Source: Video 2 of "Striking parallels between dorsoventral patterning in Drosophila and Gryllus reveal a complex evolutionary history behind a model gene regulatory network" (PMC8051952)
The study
The authors ask how the Toll and BMP signalling pathways pattern the back-to-belly axis of the cricket embryo, using gene knockdown, marker gene staining and live imaging, and compare the cricket with other insects.

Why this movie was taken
It is part of the description of normal early development; no knockdown is mentioned for this embryo. The transgenic line pXLBGact Histone2B:eGFP labels nuclei green under a ubiquitously active promoter. The large panel is a surface view of the ventral side, anterior to the left. The narrow panels on the right and below are z-sections (views in depth), apparently cut along the red vertical and cyan horizontal lines. The movie runs from early to late germ anlage condensation (egg stages 2.2 to 2.6); the germ anlage is the part of the blastoderm that forms the embryo proper and amnion, while most other blastoderm cells form the extraembryonic serosa, whose nuclei are large and widely spaced. Frame interval and scale are not given.

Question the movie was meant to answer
How do the cells on the ventral side of the egg change their arrangement during this period, at the surface and in depth?

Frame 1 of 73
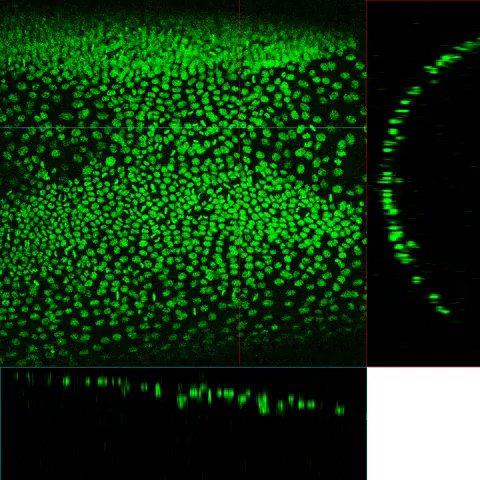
The cricket blastoderm is a sheet of cells wrapped around the yolk. Histone2B:eGFP marks the chromatin of each nucleus, so nuclear spacing stands in for cell packing; cell borders and yolk are unlabelled. During condensation, future embryonic and amniotic cells draw together into a compact germ anlage, while serosal cells stay spread out and will enclose yolk and embryo. In this species Toll and BMP signalling help set cell fates along the back-to-belly axis. This embryo, with no reported knockdown, shows the normal movements against which disturbed patterning can be judged, and the depth sections test whether cells also leave the surface.

At present the germ anlage is only loosely assembled. Small, crowded nuclei form two lateral plates, one foreshortened where the egg curves away, joined across the ventral side by a bridge of intermediate density. The gaps ahead of and behind this bridge hold widely spaced nuclei covering roughly twice the area of those in the plates. Such nuclei could be serosal, but size alone does not settle it: ventral cells that have not yet condensed or finished dividing could look the same. Scattered thin, bright bars look like metaphase plates seen edge-on, so some cells are probably dividing. In depth, the nuclei follow the egg's curvature as essentially one layer, slightly uneven in places, with no clear inner layer or fold.

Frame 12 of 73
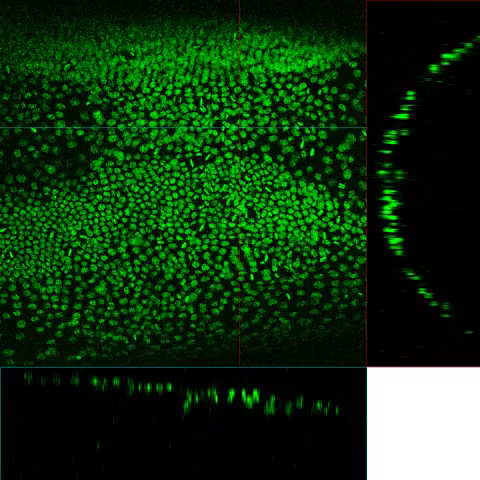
The germ anlage is becoming denser, through cell division and the first inward movement. Nuclei in the ventral bridge and the better-seen lateral plate are now smaller and closer together, and the plate's margin against the sparse region ahead is sharper. Metaphase bars and paired anaphase plates appear at scattered sites throughout the interval, so these cells divide without obvious synchrony. The better-seen plate has also shifted toward the midline by about one nuclear spacing, while the foreshortened plate has hardly moved. Crowding therefore has two sources, though their shares cannot be given without following individual cells.

Cells in both sparse gaps divide too. In the gap behind the bridge nuclei become smaller and closer; in the gap ahead several metaphase and anaphase figures appear midway through the interval, but the nuclei remain sparse. These divisions weaken a serosal reading for either gap. The cells may be uncommitted or belong to the anlage, since in the beetle *Tribolium* serosal nuclei become polyploid rather than dividing (PMC6047830).

In depth, the cells still form essentially one curved sheet. A few nuclei sit slightly deeper, but this could reflect packing or nuclear movement during division, and no continuous inner layer or furrow has formed.

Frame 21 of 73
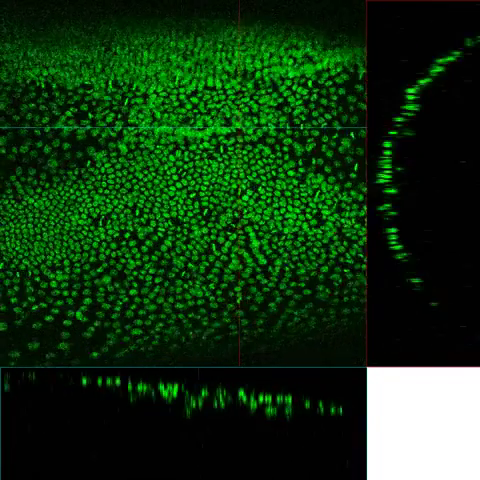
The two lateral plates are merging across the ventral side into a broader germ anlage. Nuclei in the bridge are now packed almost as closely as those in the better-seen plate, and the plate's formerly distinct margin with the posterior gap is blurring. That gap has partly filled with closer nuclei, and metaphase bars appeared there along the way. Convergence contributes as well: the better-seen plate moved about another nuclear spacing toward the midline, and the foreshortened plate has begun to move the opposite way, so both sides now approach each other. Many posterior gap cells are thus probably germ anlage. The anterior gap is still sparse and the anlage encroaches on its edge. Its large nuclei could still be serosal, but the earlier divisions among them argue against counting them as settled serosa.

Along the section through the bridge, more nuclei now sit staggered at two depths. Crowding in a thickening epithelium could produce this, as could nuclei shifting during the cell cycle, so it does not establish internalization. The transverse section still shows mainly one curved layer, without a furrow.

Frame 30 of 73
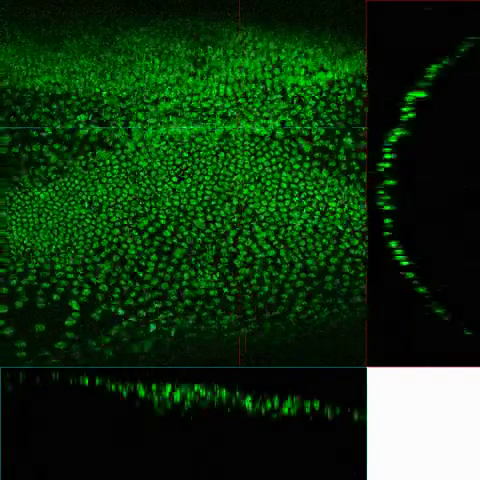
The germ anlage is becoming a more continuous ventral sheet as its two lateral plates close together behind the bridge. The posterior gap has shrunk to a small pocket, its former interior now holding small nuclei at nearly plate-like spacing. Metaphase bars appeared in and around this region early in the interval but are hard to find at its end, when the signal is also less crisp. Local division has thus probably supplied some of the new nuclei. The plates supply others: each has moved toward the midline by about one nuclear spacing in this interval, the foreshortened plate now keeping pace with the better-seen one. The anterior gap remains open but narrower, as the anlage advances around large-nucleated cells of uncertain fate.

In depth along the bridge, the staggered nuclei now form a more continuous band that thins toward both ends. Its persistence makes brief mitotic displacement alone a less likely cause and favours crowding in a thickened, perhaps pseudostratified epithelium. The transverse section remains a curved sheet with no clear furrow or separate inner layer, so internalization is still not shown.

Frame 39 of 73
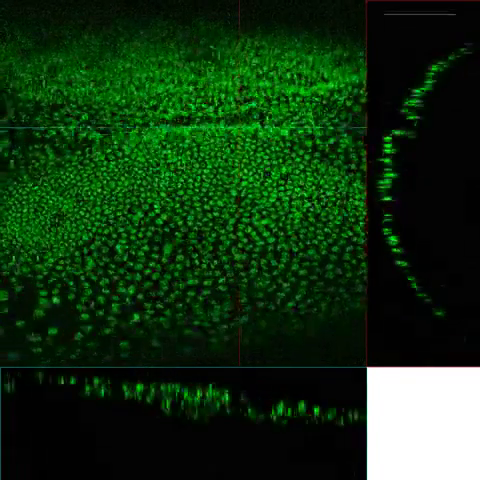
The germ anlage is starting to fold inward along the ventral side. A narrow cleft devoid of surface nuclei opens in the bridge between the two plates, clear by about frame 36 and persisting since. In the transverse section, the former gentle bend becomes a step, with nuclei running inward from the edge of the better-seen plate. Along the bridge, nuclei reach deeper and, behind the thickest part, a short stretch has lost its superficial ones.

This looks like the onset of ventral internalization, probably of presumptive mesoderm, though no fate marker confirms that. Apical constriction could drive it, as in the *Drosophila* ventral furrow, or the converging plates could buckle or override the midline cells; nuclei alone cannot distinguish these. The bridge's earlier staggering may therefore have been an early phase of internalization rather than just pseudostratified crowding.

Convergence is lopsided as the cleft appears. The foreshortened plate makes its fastest advance so far, about one and a half nuclear spacings toward the midline, while the better-seen plate's edge slows to roughly half a spacing. Midline cells pulling inward, or the far plate being pushed toward them, would both fit. Meanwhile the anterior gap keeps filling and the better-seen plate's outer flank, still sparse, keeps moving ventrally.

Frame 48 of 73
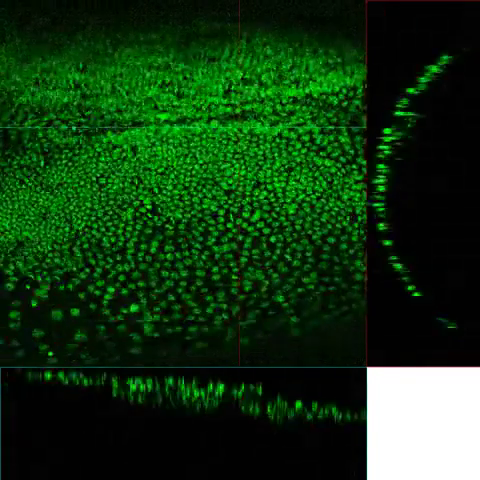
The ventral cells now lie in two tiers in places, and the surface is starting to close over them. Behind the thickest part of the bridge, the stretch that lacked superficial nuclei at frame 39 has regained a shallow row, with a separate deeper row beneath it. In the transverse section the one-sided step has become a two-sided notch: the surface of the foreshortened plate has risen almost level with the better-seen plate, while nuclei in the cleft between them stay deep. Strands of nuclei run inward from both margins. The better-seen plate's edge has probably advanced across the fixed section line, covering the deeper cells, so the earlier loss of surface nuclei was transient.

This strengthens the case for internalization, with sunken midline cells flanked by two approaching plates. Plate edges converging over those cells and a furrow closing would look alike here, and mesodermal identity remains untested. The cleft persists as a narrow, irregular seam that now also extends farther forward, so closure is incomplete. Farther out, the plate grades into sparse flank nuclei, the largest beside its anterior end probably being serosal.

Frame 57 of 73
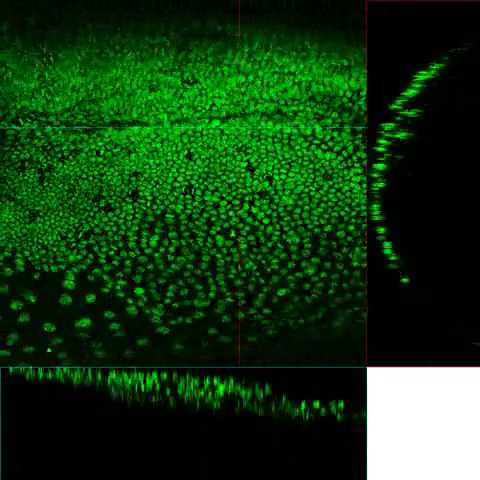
The two plates are closing over the ventral cells, and the notch between them is narrowing. In the transverse section, the gap at the seam is narrower and shallower than at frame 48, with nuclei from both flanks still angling inward and some lying well beneath the sheet. Both margins crept toward the midline during the interval, each by less than a nuclear spacing, so neither plate simply slides over a stationary other. That symmetry fits a closing furrow, but plate edges meeting over sunken cells would look the same. Presumptive mesoderm is still the likely identity of the deep cells.

Farther forward, the anterior gap has largely filled with small nuclei, leaving a narrow seam that is now the clearest part of the midline. The section just beside it shows a thicker nuclear band reaching more anteriorly, so convergence and perhaps internalization have spread forward.

Mitotic bars beside small nucleus-free spaces in the plate suggest that some cells round up to divide during this closure. On the flank, large, probably serosal nuclei stand apart from the sharpening anterior edge of the anlage, yet shift ventrally too and faster than the plate margin, suggesting that the surrounding sheet follows the condensing tissue.

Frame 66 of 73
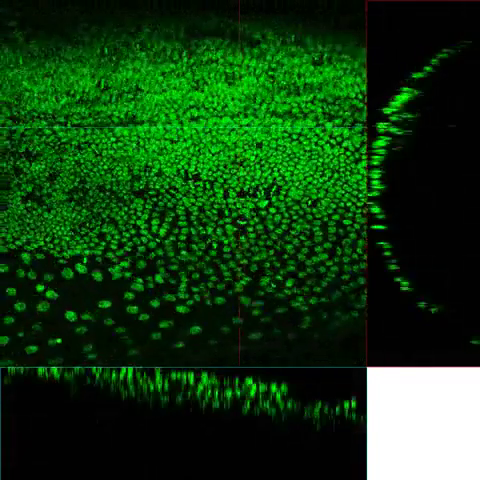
The midline is closing over its inner cells from the middle of the anlage. The surface seam has become hard to trace there but remains distinct both farther forward and in a stretch farther back, so closure has reached the middle first. Along the midline section, the two-tiered nuclear band reaches farther back before dropping to the deeper, thinner posterior layer. More than half of that shift matches a general posterior movement of the surrounding nuclei, leaving at most about one nuclear spacing of true posterior advance. The band's anterior end now lies at the upper limit of the imaged depth, so its thinness there says nothing about whether internalization has spread forward. Across the body, nuclei still lie beneath the surface under a shrinking notch; furrow closure and plates meeting over sunken cells remain unresolved.

On the flank, large, probably serosal nuclei move ventrally and posteriorly, faster than the plate, and their sharp boundary with the retreating anlage edge now extends farther back. Coordinated sheet movement fits this, whether serosa pushes or is pulled. Meanwhile, metaphase bars lie inside a cluster of nucleus-free spaces in the plate, as expected of cells that have rounded up, so locally grouped divisions continue to add cells as the anlage narrows.

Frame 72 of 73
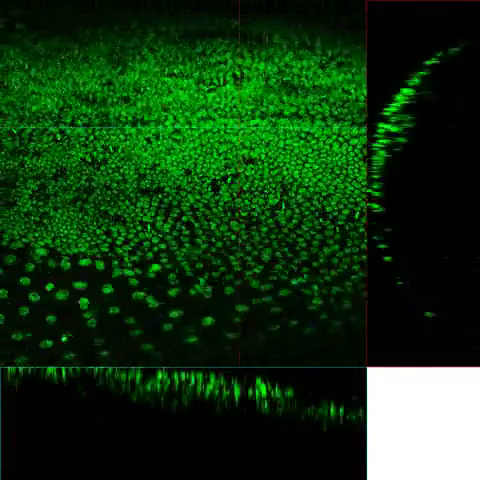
The ventral midline is now sealed at the surface through the middle of the anlage, with inner cells remaining beneath it. In the transverse section, the notch has shrunk to a slight dip in a nearly smooth outer arc, while other nuclei still lie deeper inside the curve, so closure has covered the internalized cells rather than returned them to the surface. The anterior seam is fainter, so closure is probably advancing forward. Farther back a dark stretch of seam persists, and the thick midline band's slight posterior shift is no more than the drift of neighbouring nuclei, so no posterior advance is shown in this interval. In *Tribolium* too, the ectodermal plates fuse along the ventral midline once the mesoderm is inside (PMC6794076), although its ventral cells form a furrow. Whether a furrow pinched shut or plate edges met here remains unresolved, as does mesodermal identity.

The plate margins have almost stopped approaching each other, yet large, probably serosal nuclei keep shifting ventrally and posteriorly behind the anlage edge, as coordinated sheet movement would predict. Clusters of metaphase bars within nucleus-free spaces now appear in the opposite plate and at new places in the anterior plate, suggesting that local groups of cells are dividing at new sites as condensation nears completion. Some spaces without bars may only be nuclei lying above the imaged depth.

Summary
The cricket germ anlage forms as blastoderm cells draw together ventrally, multiply and then send some cells beneath the surface, while probable serosal cells remain spread out. Histone2B:eGFP shows this only through nuclei.

At frame 1, two dense lateral plates joined by a looser bridge form essentially one curved layer. By frames 12–30, the plates merge as the better-seen one, then both, shift toward the midline. The posterior gap fills with small nuclei, and scattered mitoses, including some in both gaps, show that division accompanies convergence. Nuclei along the bridge become staggered in depth from about frame 21.

A ventral cleft is clear by about frame 36, as the foreshortened plate advances fastest, and at frame 39 the transverse section has a step with nuclei running inward. By frame 48 this is a two-sided notch, and a shallow row covers deeper nuclei in places. The notch then narrows and shallows. By frame 72, the middle of the anlage is nearly smooth over inner cells, probably presumptive mesoderm, while a posterior stretch of seam persists. Meanwhile the anlage edge retreats ventrally, with large, probably serosal nuclei following behind it.

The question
At the surface, ventral cells change from two plates separated by sparse regions into one compact sheet (frames 1–30), which then opens a narrow midline cleft (about 36–39) and seals it through the middle first (57–72). In depth, one layer becomes staggered (21–30), then some nuclei move inward (39–48) and are progressively covered (48–72).

The movie answers clearly that cells condense, that both plates move toward the midline, and that the ventral region becomes multilayered. It answers only partly how: its 25 distinct time points and fixed sections do not follow individual cells inward, and nuclei alone cannot separate furrow closure from plates meeting over sunken cells. The top of the sheet reaches the limit of the imaged depth from about frame 57 anteriorly, so late thickness there is uncertain. Mesodermal fate is not shown.

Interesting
1. Nucleus-free spaces, some containing metaphase bars, cluster in the plates from about frame 51 and most clearly at 63–72, whereas earlier divisions looked scattered. Rounded dividing cells could occupy them, forming mitotic domains or relieving tissue tension; cell loss, or nuclei lying above the imaged depth, could explain those without bars. Confidence is high for division where bars are seen, low for its role. Membrane and phospho-histone H3 labelling in a taller stack, then mitotic arrest, would test this.

2. Flank nuclei beside the anlage at frames 57–72 cover roughly one and a half to two times the area of the anterior gap nuclei at frame 1, and stand farther apart. The gap cells divided, so they may not have been serosa at all; alternatively, serosal cells may enlarge by endoreplication, as *Tribolium* serosa becomes polyploid (PMC6047830). Confidence is moderate for the difference, low for its cause. Tracking, DNA quantification and EdU labelling would distinguish these.

3. The thick midline band ends in a step to a deeper, thinner posterior layer. Between frames 39 and 57 this step moves back by about five nuclear spacings while neighbouring nuclei barely shift along the axis, so covering cells probably advance posteriorly then. Between 57 and 72 most of its further movement is shared by the surrounding tissue. Closure may therefore spread in a burst and then slow, or the plate edge may cross the fixed section line obliquely. Confidence is moderate for the movement, low for its cause. Light-sheet tracking with a *twist* reporter and local ablation would test this.

